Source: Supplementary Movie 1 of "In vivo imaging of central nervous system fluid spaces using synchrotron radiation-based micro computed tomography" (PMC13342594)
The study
The authors develop fast synchrotron X-ray micro-CT to image the cerebrospinal fluid (CSF) spaces of the whole mouse brain in living animals, with or without contrast agent.

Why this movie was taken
To ask whether imaging live animals is needed for anatomy, or whether post-mortem imaging would do. A 12-week-old female C57BL/6JJmsSLC mouse (JP34), with no surgery and no contrast agent, was given a five-fold overdose of its anaesthetic mix (medetomidine, midazolam, butorphanol) 3 min before scanning began. Single panel: one coronal slice of the head through the lateral ventricle region, taken from each 3D scan. Grey level reflects X-ray attenuation (bone is bright), with edge enhancement; streaks from bone are artefacts. Each scan took 23 s, one every 40 s, 60 time points; the clock in the frames runs from 0.0 to 39.3 min. Scans were rigidly registered to the first one using bone. Voxel size 7.92 µm. The length of the white scale bar is not given in the text available.

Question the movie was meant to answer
Do the internal CSF spaces stay the same or change after the overdose, and if they change, when and how?

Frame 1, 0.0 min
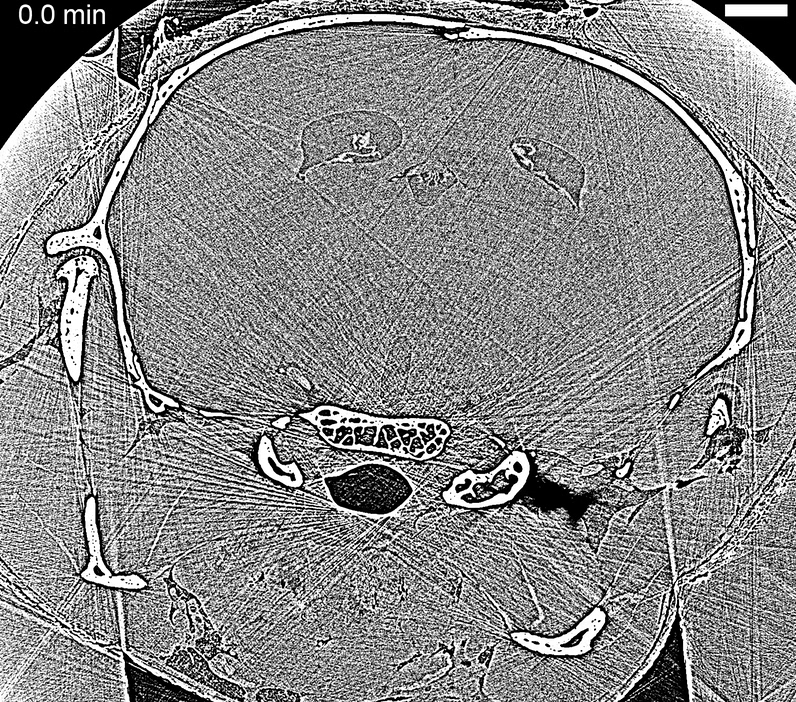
The lateral ventricles are still open, fluid-filled chambers about 3 min after the overdose, so the internal CSF spaces have not collapsed at the start of scanning. Each ventricle has a continuous outline where its ependymal lining meets brain tissue, and inside it the choroid plexus appears as a crumpled, textured tuft surrounded by CSF. The midline structure between them is probably the dorsal third ventricle with its own plexus. The two ventricles differ in shape, at least partly because the slice is tilted, as the mismatched jaw and skull-base bones show.

In life, the choroid plexus epithelium secretes CSF using ATP-driven ion transport and a good blood supply. The fluid passes through the third and fourth ventricles to the subarachnoid space, moved along by heartbeat and breathing. Because the skull is rigid, brain tissue, blood and CSF share a nearly fixed volume: if one expands, another must give way.

The overdose should depress breathing and then circulation, starving the ion pumps that hold cell volume in check. The experiment asks whether the ventricles keep their living shape through this. The nasopharynx below the skull base is air-filled, but one frame cannot show whether the mouse is breathing or its heart is beating.

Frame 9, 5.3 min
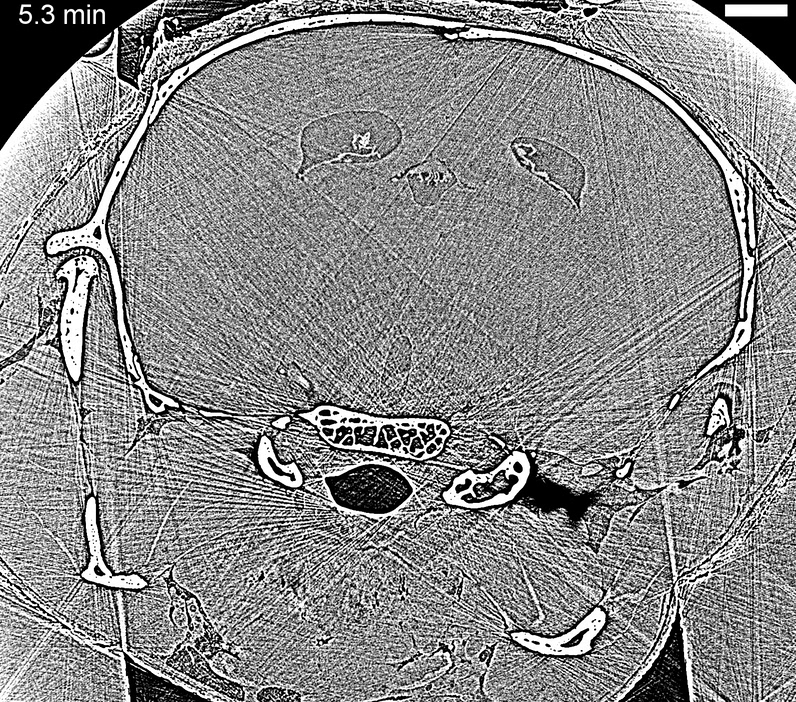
The internal CSF spaces hold their size and shape to about 8 min after the overdose. The ependymal outlines of both lateral ventricles and their choroid plexus tufts stay in place, with no clear narrowing. If neurons and glia have begun to take up water as their ion pumps fail, the swelling is still too small to press on these chambers.

The midline structure behaves the same way. The plexus lies along the roof of a small rounded pouch, already outlined in the first scan, and the cross-section of this pouch stays within about 1%. This supports the reading of a dorsal third ventricle, and shows that no CSF has visibly entered or left it.

Soft-tissue planes around the jaw and the texture of the brain become a little steadier from scan to scan by about 2 to 3 min. Each scan averages 23 s of breathing and pulsation, so body movement has probably weakened slightly, though neither breathing nor heartbeat was measured. The change is small and does not show that either has stopped.

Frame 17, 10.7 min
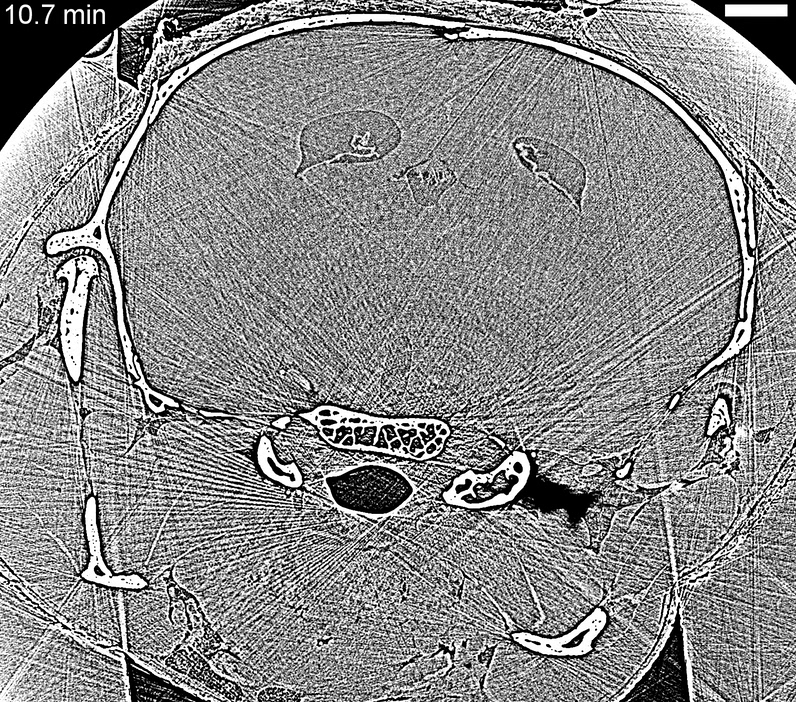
The lateral ventricles stay open to about 14 min after the overdose, with little change in area. Both have moved slightly outward, away from the midline, by a little over 1% of the wider ventricle's width, with inner and outer walls shifting together. The brain has probably slipped or tilted slightly within the skull, since a shrinking chamber would bring its walls closer. The dorsal third ventricle keeps its outlined pouch, its floor at the same level. In other work, ion-pump failure makes neurons and glia swell within minutes of blood flow stopping, and the water is taken first from the extracellular space around them (PMC11163777). Either perfusion has not fully failed, or swelling has not yet drawn noticeably on these chambers.

The choroid plexus of the wider ventricle becomes fainter, while that of the narrower one becomes slightly more distinct. Blood draining from its capillaries should affect both sides alike, so a change of shape or a shift through the slice is likelier.

Outside the brain, low-attenuation pockets near the lateral skull base give way to bright material from about 8 min, and the throat planes fade. Soft tissue may be settling as muscle tone is lost, but growing breathing movement during each scan would blur these planes too.

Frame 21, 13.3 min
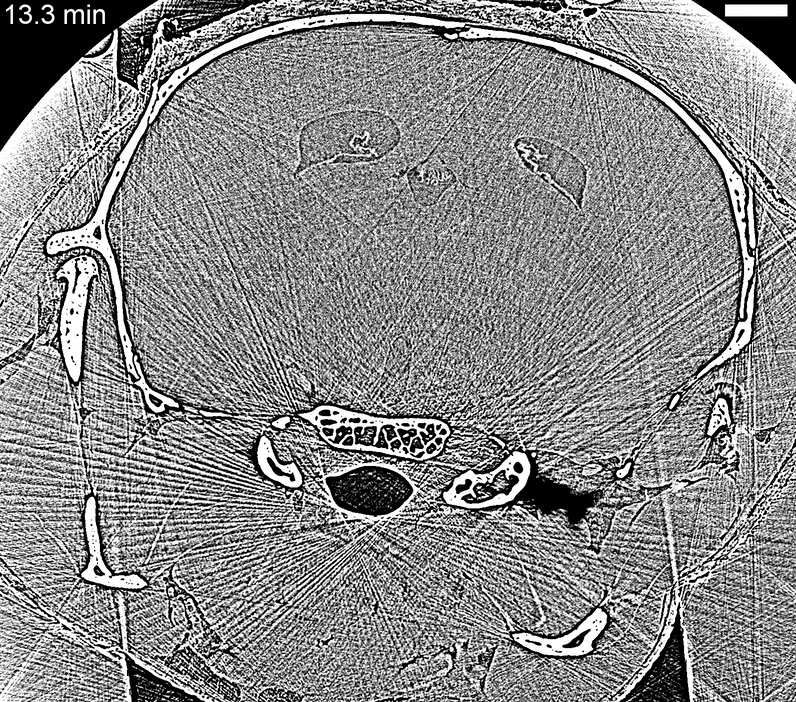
The dorsal third ventricle still holds its CSF about 16 min after the overdose. Its pouch stays outlined beneath the choroid plexus, although stronger bone streaks make the boundary noisier, and its cross-section is the same as at the start. The wider lateral ventricle also keeps its area to within about 1%. Any swelling of neurons and glia is therefore still being fed mainly from the extracellular space or vessels, or has barely begun.

Both lateral ventricles continue to move outward from the midline, now by about 2% of the wider one's width since the start, while the third ventricle stays put. The brain is probably slipping or tilting slightly through the slice. In the narrower ventricle the plexus extends further along the chamber and looks more distinct, while in the wider one it thins. These opposite changes fit plexus tissue moving or passing through the slice, and weaken my suggestion that draining blood was making it fade. In a living mouse from the same study the plexus also drifts slowly, so such movement is not a sign of death.

The throat keeps losing detail and streaks strengthen, which fits growing movement of the head or breathing. The nasopharynx keeps its shape, so the airway has not collapsed here.

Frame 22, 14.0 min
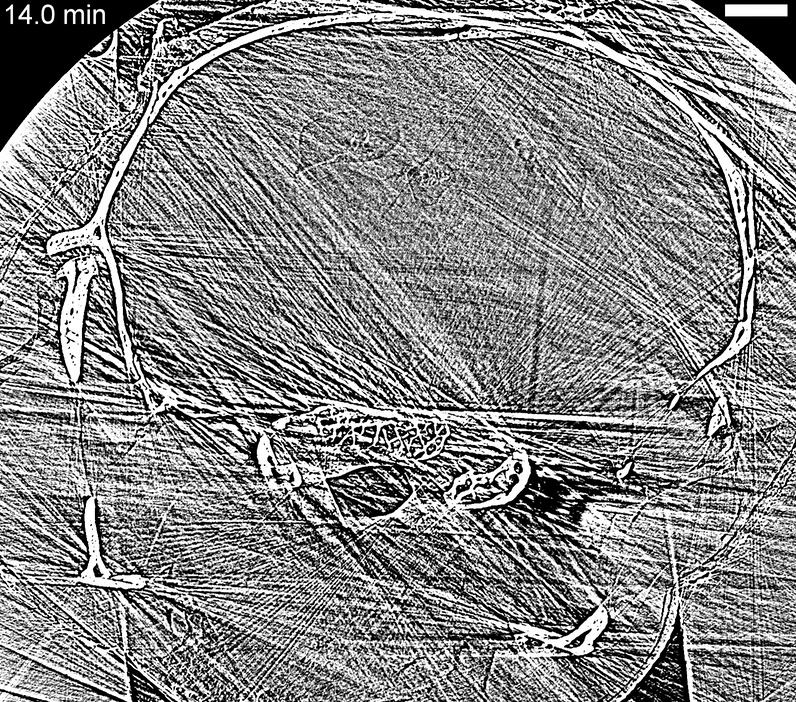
The whole head moved during this 23 s scan, about 17 min after the overdose, most likely because of a gasp or another brief agonal movement. Streaks spread from the skull, skull base and jaw together, and the marrow lattice of the skull base is smeared, so the bone itself shifted rather than the brain moving within it. In other work, severe oxygen lack makes the brainstem respiratory network replace normal breathing with forceful gasps of large volume (PMC11495181), which would suggest that some brainstem and muscle function survives here. A passive slump as muscle tone is lost, or a shift in the holder, could look the same.

The CSF spaces cannot be measured now. The wider lateral ventricle and one wall of the dorsal third ventricle remain faintly traceable in their old positions, so the near-disappearance of the narrower ventricle and its plexus is not evidence of collapse. The gradual blurring of the throat over the preceding minutes may have been the build-up of stronger breathing efforts toward this movement.

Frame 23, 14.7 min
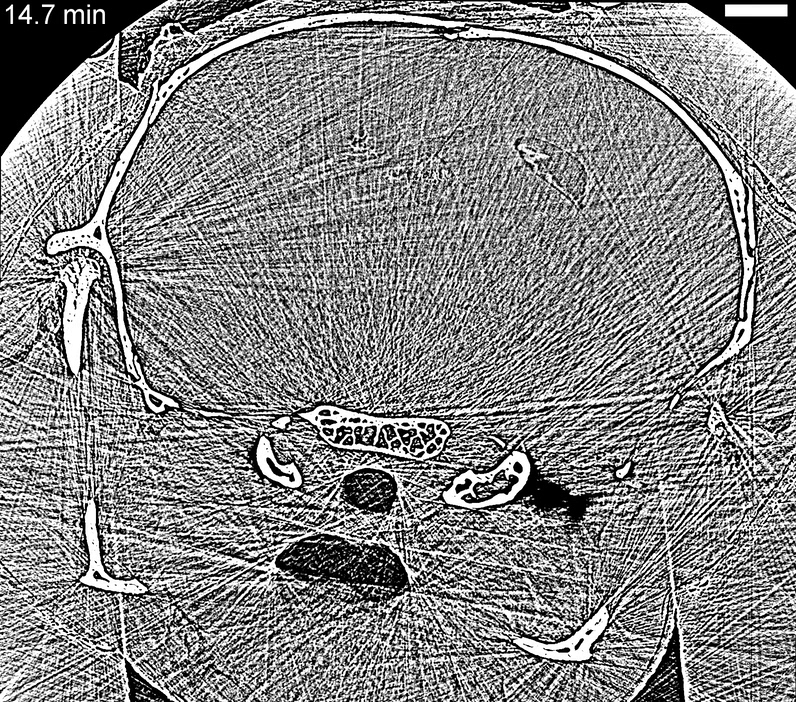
The airway rearranged around the movement at 14.0 min: the nasopharynx is now smaller and rounder, while a large new air space, probably the oropharynx or back of the mouth, has opened below it. The soft palate, the tissue between them, has probably lifted as the tongue dropped. A gasp that drew air through the mouth would do this, which strengthens the agonal reading, but a slack tongue and palate resettling could too. The skull base and its marrow lattice are sharp again and the air spaces have clean edges, so the movement was brief.

The brain looks different as well. The narrower lateral ventricle keeps its plexus and part of its ependymal outline, but the wider one, still traceable at 14.0 min, is reduced to a small patch of probable plexus, and the midline chamber is barely visible. The wider ventricle may have narrowed, perhaps as swelling tissue displaced CSF, or the brain may have shifted within the skull. Remaining streaks could hide a faint outline, so collapse needs confirmation in later scans.

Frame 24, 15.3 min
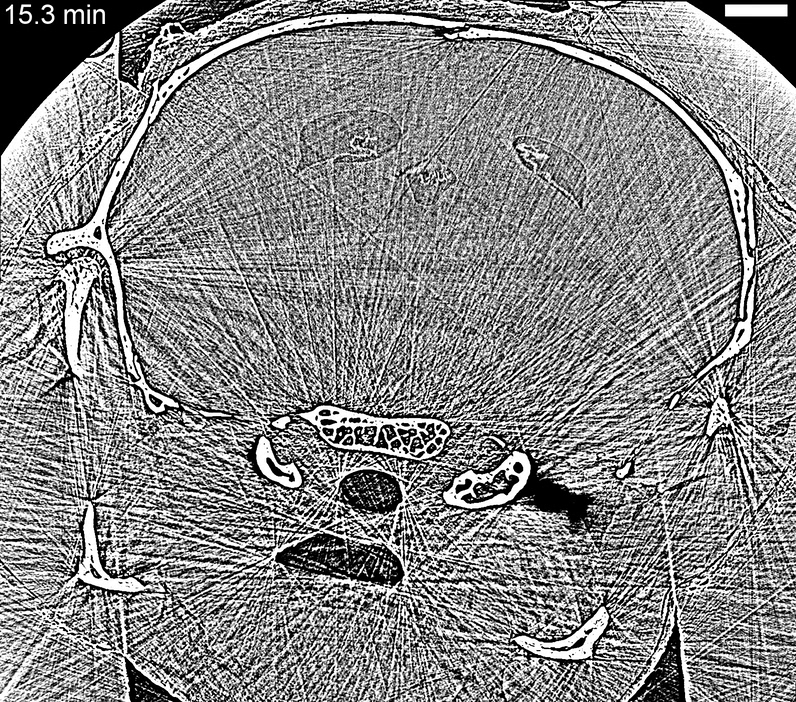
The wider lateral ventricle did not collapse with the movement. About 18 min after the overdose its ependymal outline is again traceable around its plexus, close to where it lay before, so my suggestion at 14.7 min that it had narrowed looks wrong. A chamber emptied by swelling tissue would be unlikely to refill within 40 s. Lingering motion or streaks probably hid its faint boundary. The narrower ventricle keeps its shape, and the dorsal third ventricle is traceable again, with parts of its pouch outlined through the streaks beneath the plexus. No internal CSF space in this slice has visibly emptied.

The airway partly relaxes: the nasopharynx widens into an oval while the air space below becomes slightly shallower, and the jaw bones shift a little against the skull base. The tongue, palate and jaw are probably recoiling or settling after the movement. This fits the aftermath of a gasp, but slack tissue would settle similarly, so it does not show continuing breathing.

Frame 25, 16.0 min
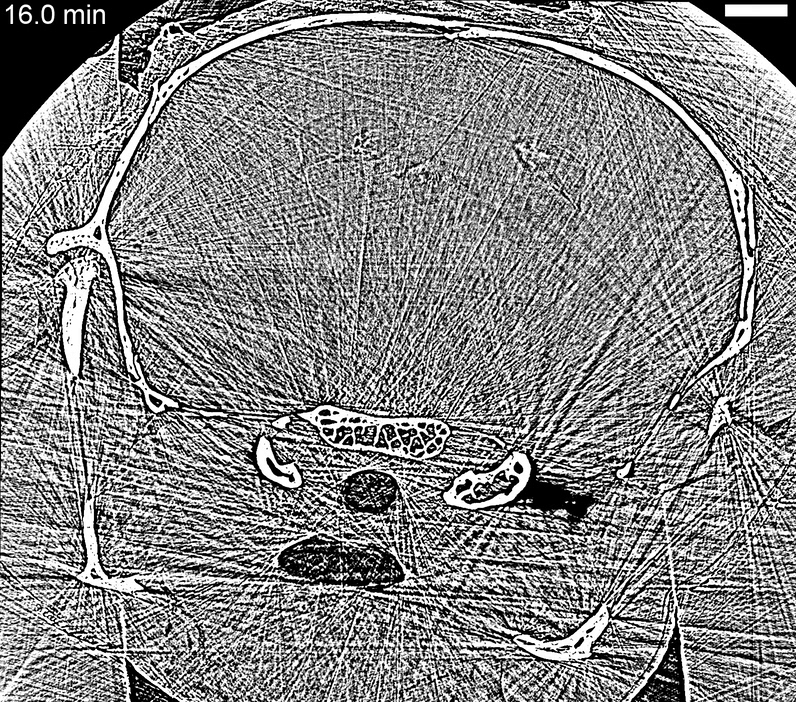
The head probably moved again during this scan, about 19 min after the overdose, though less than at 14.0 min. Streaks spread again from the skull base and jaw, but the marrow lattice of the skull base stays recognisable. The jaw bones also change in outline relative to the skull, so the jaw itself has shifted, and the nasopharynx becomes smaller and rounder while the air space below stays open. Another weak gasp could do this, and a second movement 2 min after the first makes gasping somewhat more plausible. Slack jaw and throat tissue settling in steps remains possible, and a single slice cannot show airflow.

The lateral ventricles cannot be measured now. Their ependymal outlines are almost lost, but plexus remnants persist close to their earlier positions, as does a faint midline patch. Because similar outlines reappeared at 15.3 min, this loss is probably blurring and streaks rather than CSF leaving; clearer scans must decide.

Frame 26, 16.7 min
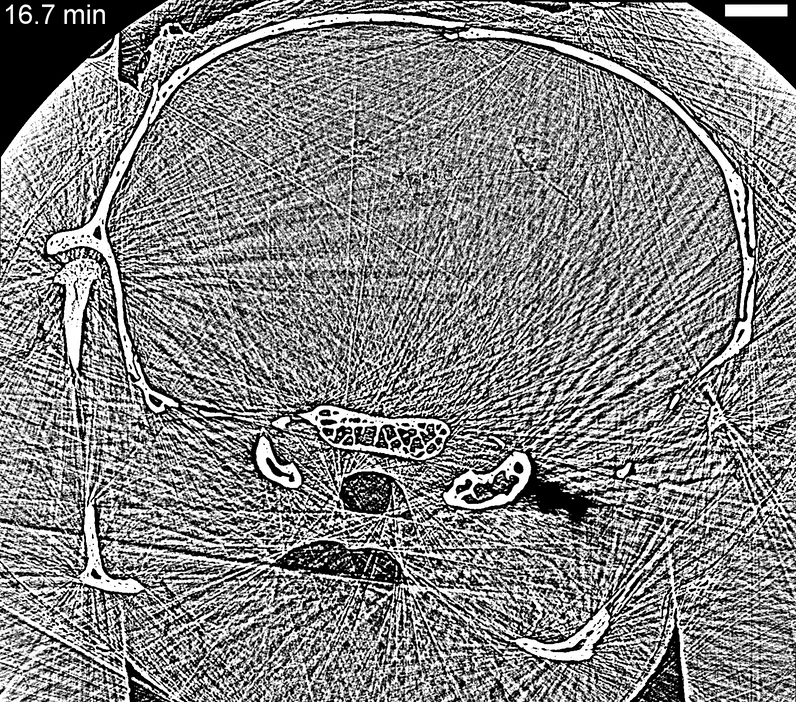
The throat and jaw are still moving about 20 min after the overdose, and this time the movement seems to be mostly in soft tissue and jaw rather than the whole head. The skull base keeps a crisp marrow lattice, while the nasopharynx gains a second edge along one side and the air space below becomes shallower, with a notched, two-lobed roof. The soft palate and tongue therefore probably changed position during the 23 s scan. The jaw bones also shift and change outline relative to the skull. Movement in successive scans fits repeated weak gasps, but slack tissue creeping into place remains possible.

The lateral ventricles still cannot be measured. A faint looped trace of plexus or ependyma persists on one side close to its earlier position, while the opposite plexus and the midline patch are almost lost. Streaks now cross the brain heavily, so this could be hidden anatomy rather than lost CSF. True narrowing, as swelling cells displace fluid, cannot be excluded until a steadier scan.

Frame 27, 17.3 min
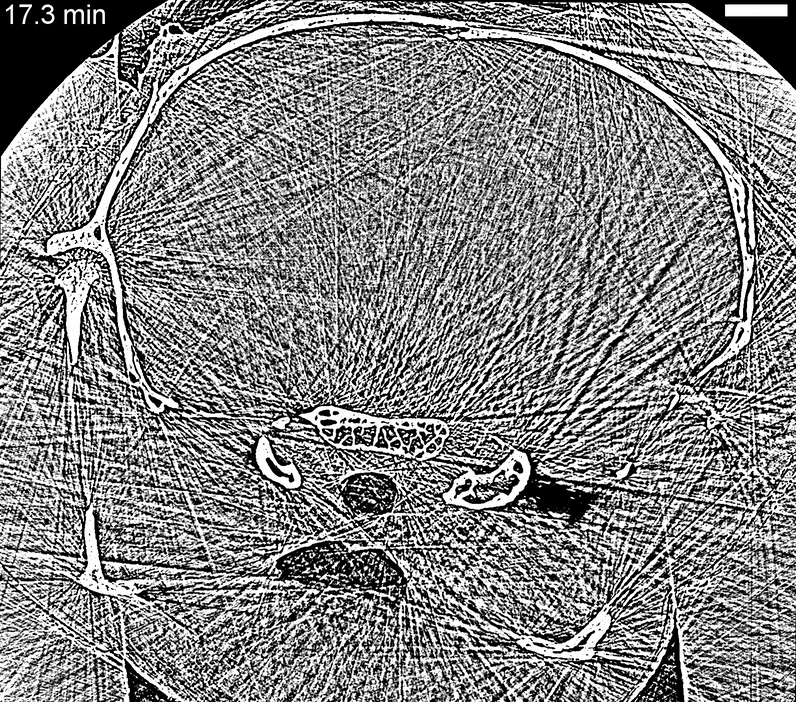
The head is probably still being moved in small jerks about 20 min after the overdose, and the skull is involved again as well as the throat. The marrow lattice of the skull base stays recognisable but is partly smeared, while the jaw and the bone beside the braincase blur and throw new streaks. The nasopharynx loses most of its second edge. The air space below keeps its notched, two-lobed roof but looks slightly deeper again, so the same palate fold persists while the tongue has probably dropped a little. This small reversal of the shallowing seen at 16.7 min fits repeated weak gasps slightly better than one-way closure by slack tissue, although the floor of the space is blurred and neither airflow nor heartbeat can be seen.

Neither lateral ventricle, nor the plexus or midline chamber, can now be traced with confidence. The bone is blurred in the same scan, so this loss says nothing about whether swelling brain tissue has displaced CSF.

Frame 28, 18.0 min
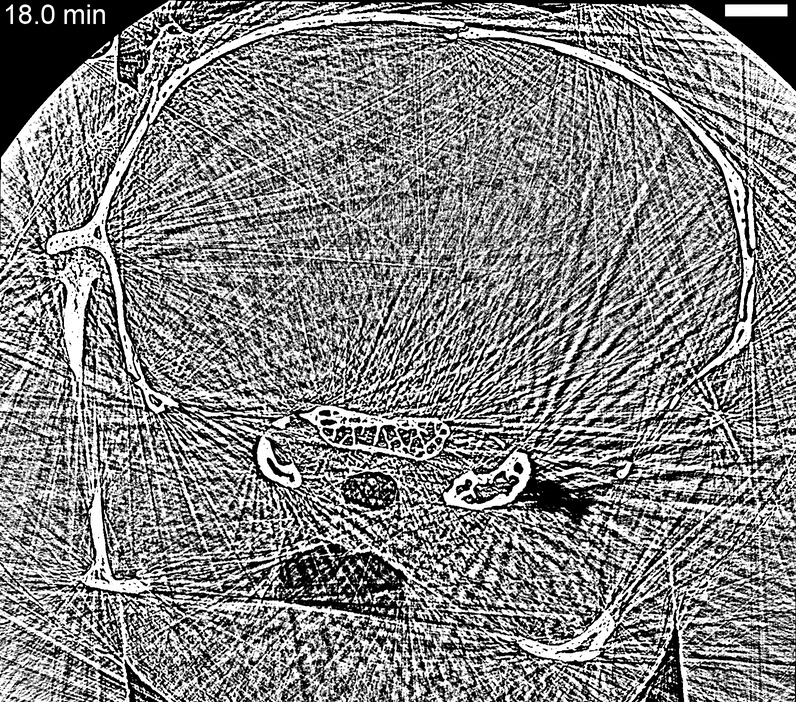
The lower jaw is still moving about 21 min after the overdose, now more than the skull base. On one side the upright jaw plate becomes thicker and taller, while the bone above it, beside the braincase, lengthens toward it. If both belong to the mandible, as is likely, the jaw has tilted or slid so that the slice cuts a fuller part of it. The opposite jaw bone blurs and lengthens upward too, but the skull-base marrow lattice stays recognisable. The nasopharynx shrinks slightly and the air space below loses its sharp edge, so the palate and tongue probably moved during the scan as well.

Jaw opening is part of gasping in other work, so weak agonal gasps remain plausible. A jaw sagging as its closing muscles go slack would look similar and needs no surviving brainstem activity.

The lateral ventricles, plexus and midline chamber remain untraceable behind streaks, leaving CSF volume undecided.

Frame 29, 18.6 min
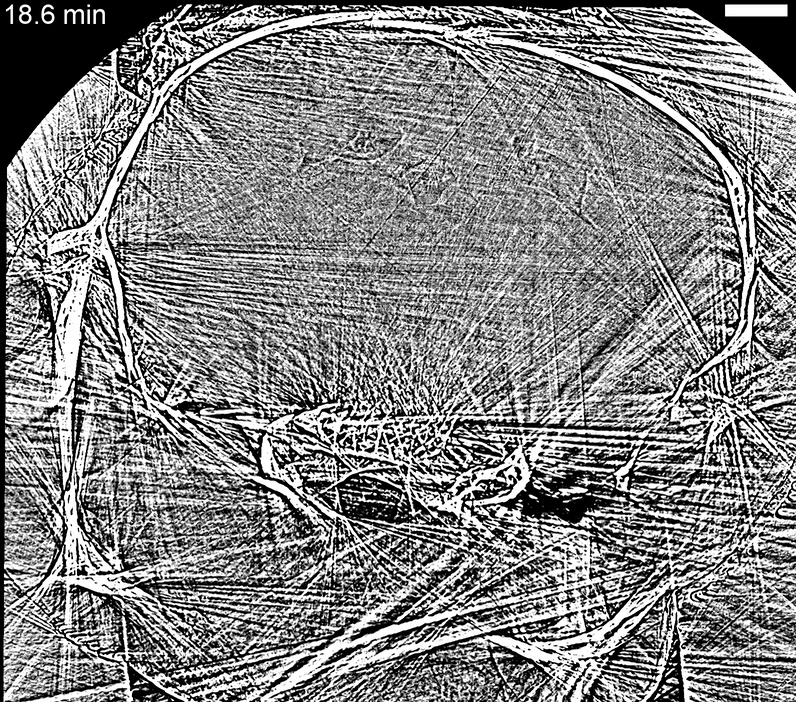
The head makes its largest movement since 14.0 min, about 22 min after the overdose, and this time skull and jaw move together. The skull-base marrow lattice, still recognisable at 18.0 min, breaks into overlapping edges. The upright jaw bone broadens and both lower jaw plates smear, so the jaw probably swung as well. The nasopharynx loses its compact oval for a wider, ragged air space, and the air space below can no longer be made out, although blur prevents calling it closed. An abrupt jerk after smaller movements fits a stronger agonal gasp better than steady sagging, but a sudden slump of slack tissue or a slip in the holder remains possible.

One lateral ventricle is faintly traceable again, with a plexus tuft inside a lens-shaped ependymal outline, so streaks rather than full collapse probably hid it at 18.0 min. The opposite ventricle and midline show only fragments, and partial narrowing cannot be measured here.

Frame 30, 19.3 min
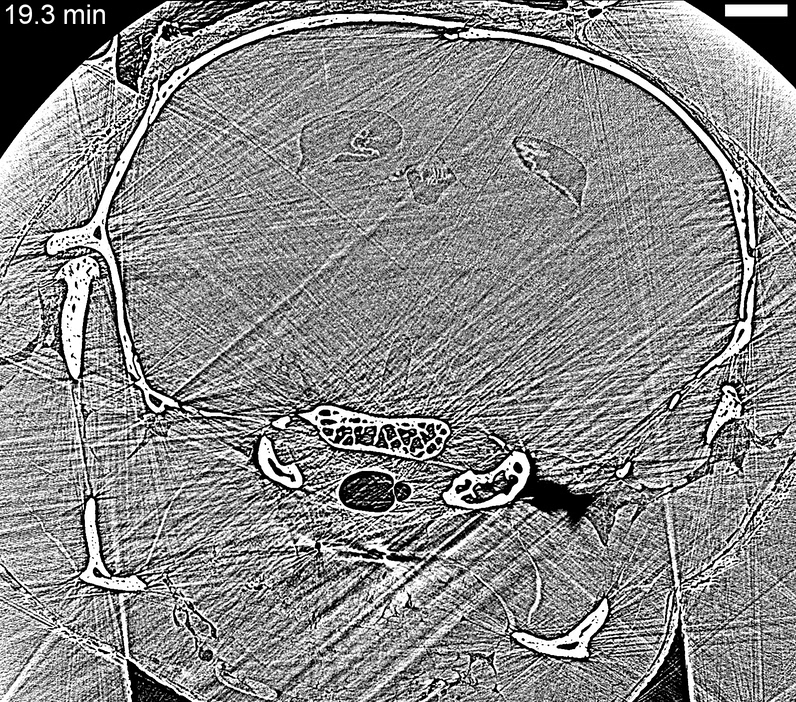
The internal CSF spaces have survived the movements. Just over 22 min after the overdose, both lateral ventricles again show ependymal outlines around their choroid plexus, close to their earlier positions. Recovery of all these boundaries within 40 s means motion hid them; a real collapse would be unlikely to reverse so fast. The dorsal third ventricle is outlined again too, but the floor of its pouch sits slightly higher than at 13.3 min. Swelling neurons and glia may therefore be starting to displace CSF from this narrow chamber, though streaks leave the small difference uncertain in this scan. The wider lateral ventricle has no measurable loss.

The head is still enough for the skull-base marrow lattice to sharpen. A rounded bony head sits beneath the skull's side shelf, probably the mandibular condyle in its joint, supporting the jaw-movement reading. The nasopharynx is a compact oval with a small air pocket beside it, while the air space below is only a slit, so tongue and palate have probably come together. A pause after a gasp fits, as does passive settling.

